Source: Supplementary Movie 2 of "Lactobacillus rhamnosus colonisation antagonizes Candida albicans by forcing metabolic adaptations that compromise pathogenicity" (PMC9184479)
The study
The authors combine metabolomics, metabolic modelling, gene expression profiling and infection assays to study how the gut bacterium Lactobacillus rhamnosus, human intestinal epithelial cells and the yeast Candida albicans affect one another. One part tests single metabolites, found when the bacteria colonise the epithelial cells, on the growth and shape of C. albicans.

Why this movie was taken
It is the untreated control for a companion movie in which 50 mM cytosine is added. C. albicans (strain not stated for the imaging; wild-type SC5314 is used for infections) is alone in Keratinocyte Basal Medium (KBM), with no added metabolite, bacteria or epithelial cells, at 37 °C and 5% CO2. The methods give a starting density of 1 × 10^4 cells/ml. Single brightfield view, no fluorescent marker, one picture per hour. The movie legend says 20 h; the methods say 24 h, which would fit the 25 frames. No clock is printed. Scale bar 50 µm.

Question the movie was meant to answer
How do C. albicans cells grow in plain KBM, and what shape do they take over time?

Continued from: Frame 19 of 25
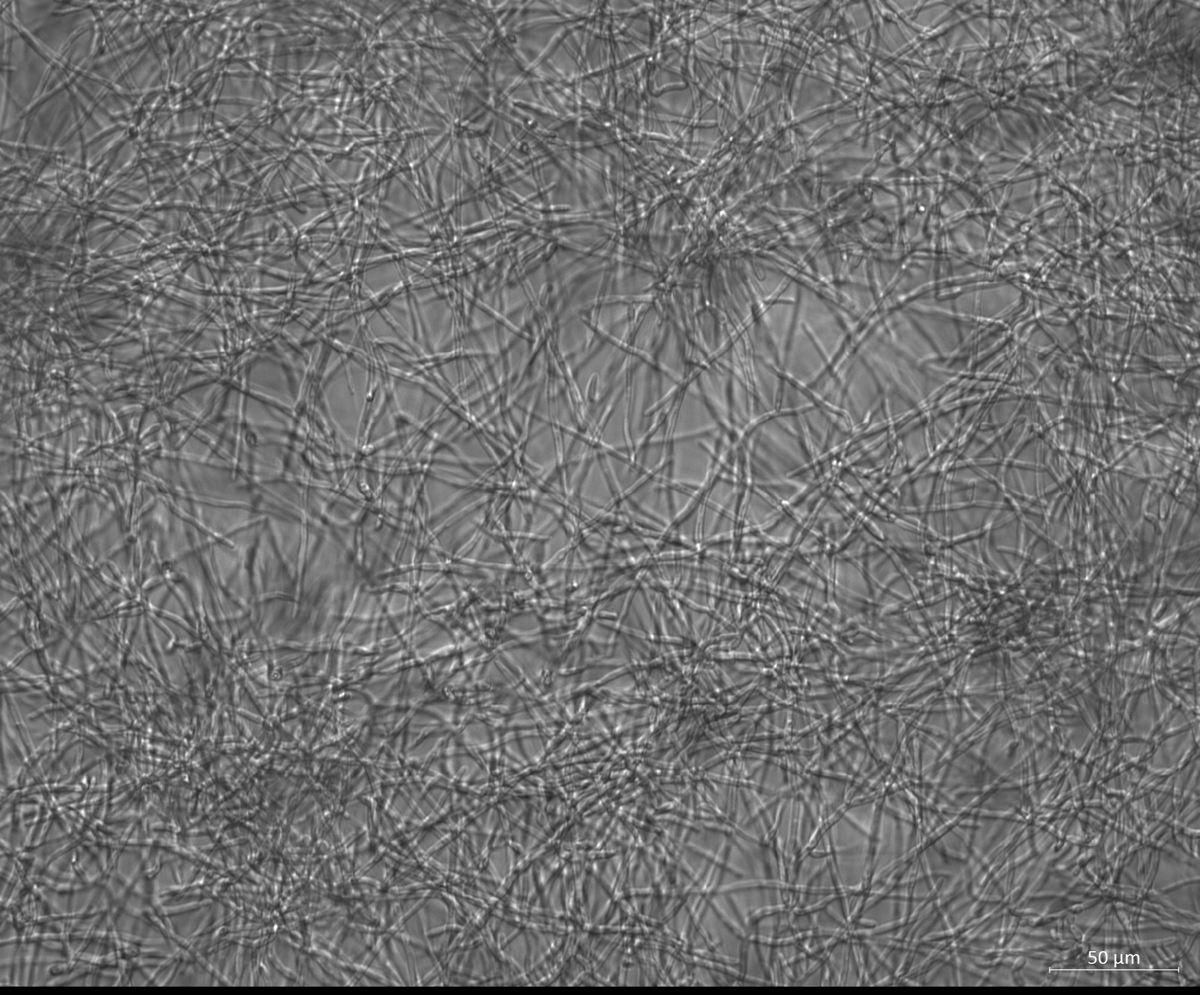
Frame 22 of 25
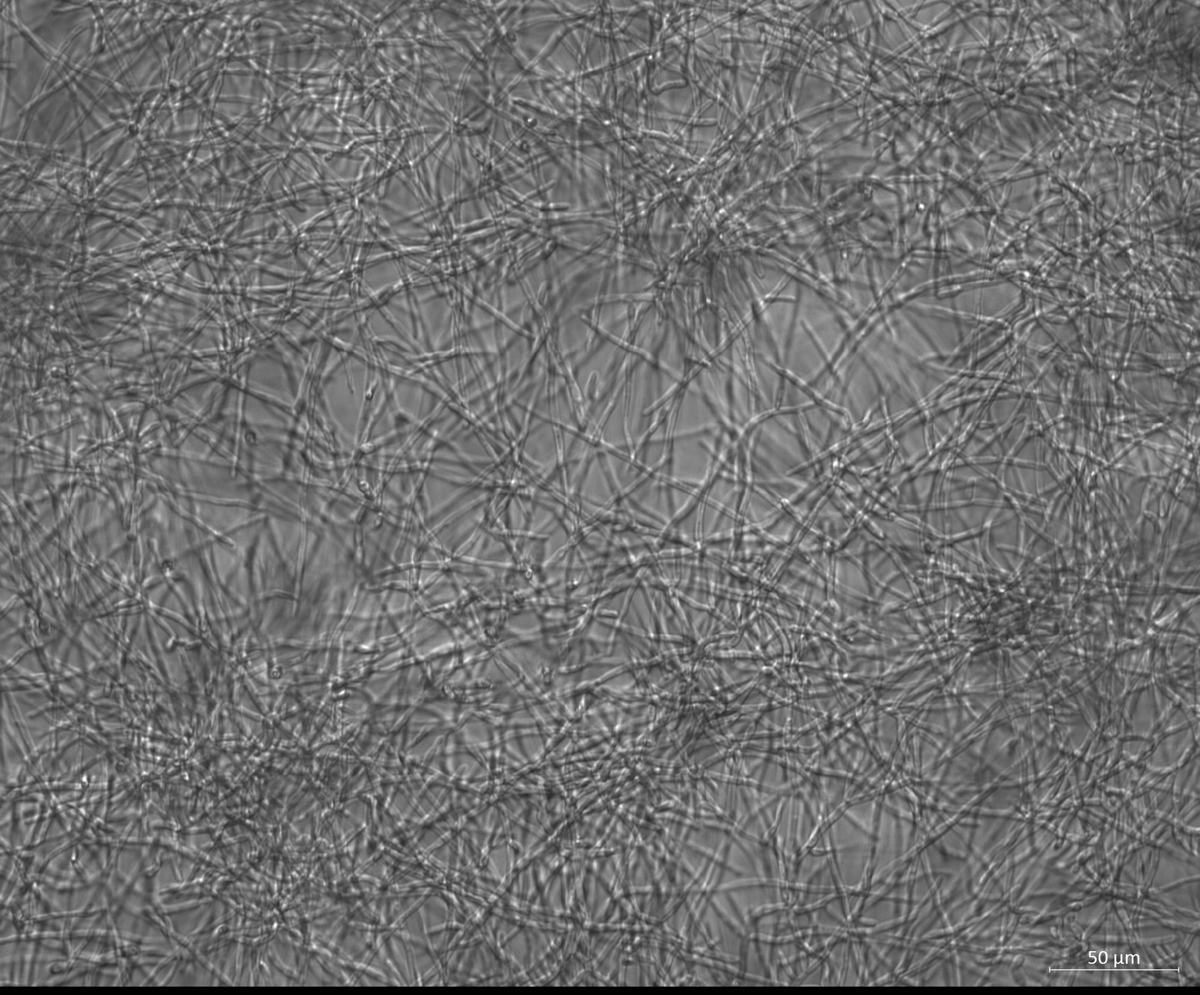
The *C. albicans* mat stays arrested as a hyphal network: over three more frames, recognisable tips at the central clearing gain no measurable length, no new branch can be followed, and the gaps remain open. Both ways the colony had been adding biomass, tip extension and new branch sites, now seem idle, which suits a shared limit such as spent nutrients, low oxygen or acidification better than a fault in individual tips. Shorter true intervals between pictures cannot be fully excluded.

The small rounded bodies beside hyphae neither enlarge nor multiply. Actively budding lateral yeast should change over three hours, so they are more likely old mother cells, hyphal ends or dormant cells. The blurred layers do not clearly thicken either, weakening the earlier suggestion that growth continues above this plane.

The hyphae keep their outlines without obvious widespread collapse, but brightfield cannot separate living, quiescent filaments from dead ones with intact walls.

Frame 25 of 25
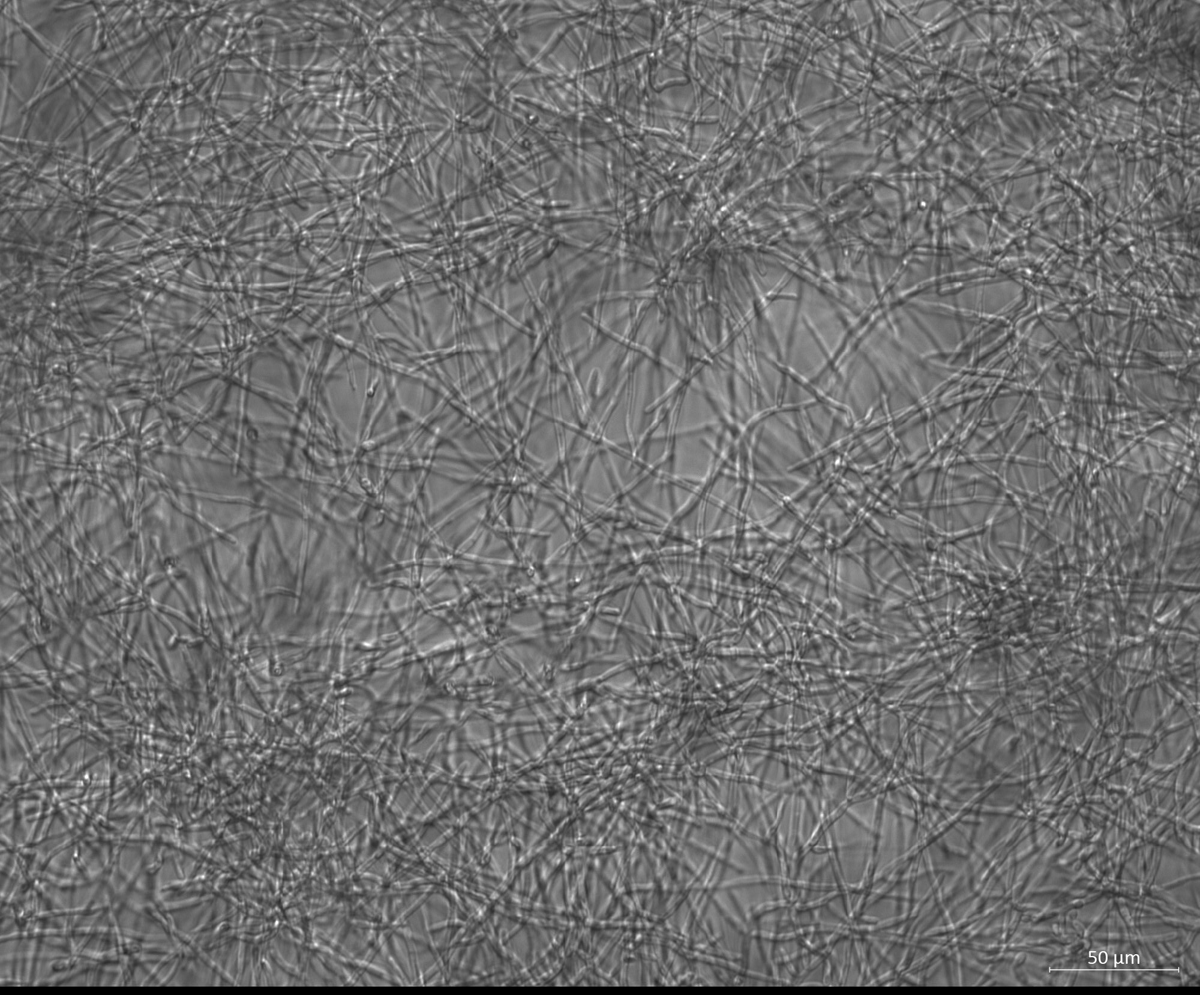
The *C. albicans* mat remains arrested to the end. The same free tips border the central clearing without measurable extension, no branch site opens, and the rounded bodies beside the hyphae neither bud nor grow; slight differences in sharpness fit focus drift. After the gradual slowdown, the standstill now spans about eight frames, so a brief pause is unlikely. A shared limit such as spent nutrients, low oxygen or acidification remains the best guess, though the movie measures none of these.

The arrested hyphae neither visibly revert to budding nor break down. In other work, mature biofilms can release lateral yeast from their top hyphal layers (PMC6106089), but none can be identified here. Intact outlines still cannot prove that the cells are alive.

Overall, plain KBM at 37 °C with 5% CO2 supports rapid germination, sustained tip growth and branching into a hyphal mat, followed by arrest. For comparison with cytosine, the growth phase, roughly the first 13 intervals, is therefore the most informative. If the movie really spans 20 h, the rates given earlier should be raised by one-fifth.

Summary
*Candida albicans* changes shape by choosing where it builds its wall: at a bud that pinches off, or continuously at one tip, making a hypha. About twenty yeast, some budding, start this movie, and more cells arrive during the first hour. On a one-hour interval, germ tubes are present by 1 h; the traced hypha then extends at nearly 20 µm per hour and reaches about 25 µm per hour by 3–6 h. By 3 h some mother cells have second outgrowths and a side branch is visible; by 6 h branched mycelia are crossing. Single tips keep about 20–27 µm per hour to 12 h, so total growth accelerates mainly because tips multiply, from mother cells and from older hyphal compartments. A layered mat covers over 90% of the field by 12 h. Extension then slows over about three hours, to 7–14 and then 3–6 µm per hour, and is near zero by about 17 h in the visible plane; the hyphae keep their form to the last frame at 24 h. If the true span is 20 h, these times shrink by one-sixth and the rates rise by one-fifth.

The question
In plain KBM, *C. albicans* grows vigorously as long, narrow, branching filaments, most consistent with true hyphae, and ends as a dense mat without an evident return to yeast. The movie answers this clearly for overall form: frame 1 shows yeast, frames 2–7 germination and branching, frames 8–14 mat formation, frames 14–17 slowing, and frames 18–25 arrest. In the companion cytosine movie the cells also start as filaments, but oval yeast then accumulate and fill much of the field, which makes the filament-only outcome here a useful baseline. The movie answers only partly for quantity. Loose cells arrive, shift or leave the view, so the germinating fraction is uncertain; overlap hides late branches and possible lateral yeast; septa and viability cannot be judged. One field per condition, without replicates, shows no variability, so the cytosine difference is only a comparison of two movies.

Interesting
1. Growth slows together at separate tips from about 13 h and stops by about 17 h, even at tips with open space. This could mean a shared limit, such as nutrients, oxygen or pH. A failure of incubation is less likely, because the slowdown is gradual, and the cytosine movie keeps changing to its end, though the two may not have been filmed together. I am confident of the arrest, but not of its cause. Exchange the medium at 15 h while logging glucose, oxygen, pH, temperature and CO2, and add a viability dye.

2. One cell germinates late, then grows at nearly the usual rate, while a round cell across the field stays bare for 7 h; later a filament ends on it and a stub appears against it. Commitment may be a variable switch separate from elongation, or that cell may only have been touched by its neighbours. This rests on two cells, so confidence is low. Track many immobilised cells with a viability dye and an HWP1 promoter reporter.

3. Filamented cells largely stay put while yeast shift, and loose yeast gather along one hypha. Germination may bring adhesion, as shown for Als3 on catheter plastic (PMC7595616), although length and entanglement could also anchor cells. Confidence is moderate for the difference in movement and low for its cause. Compare wild-type with als3 and hwp1 mutants under controlled flow.

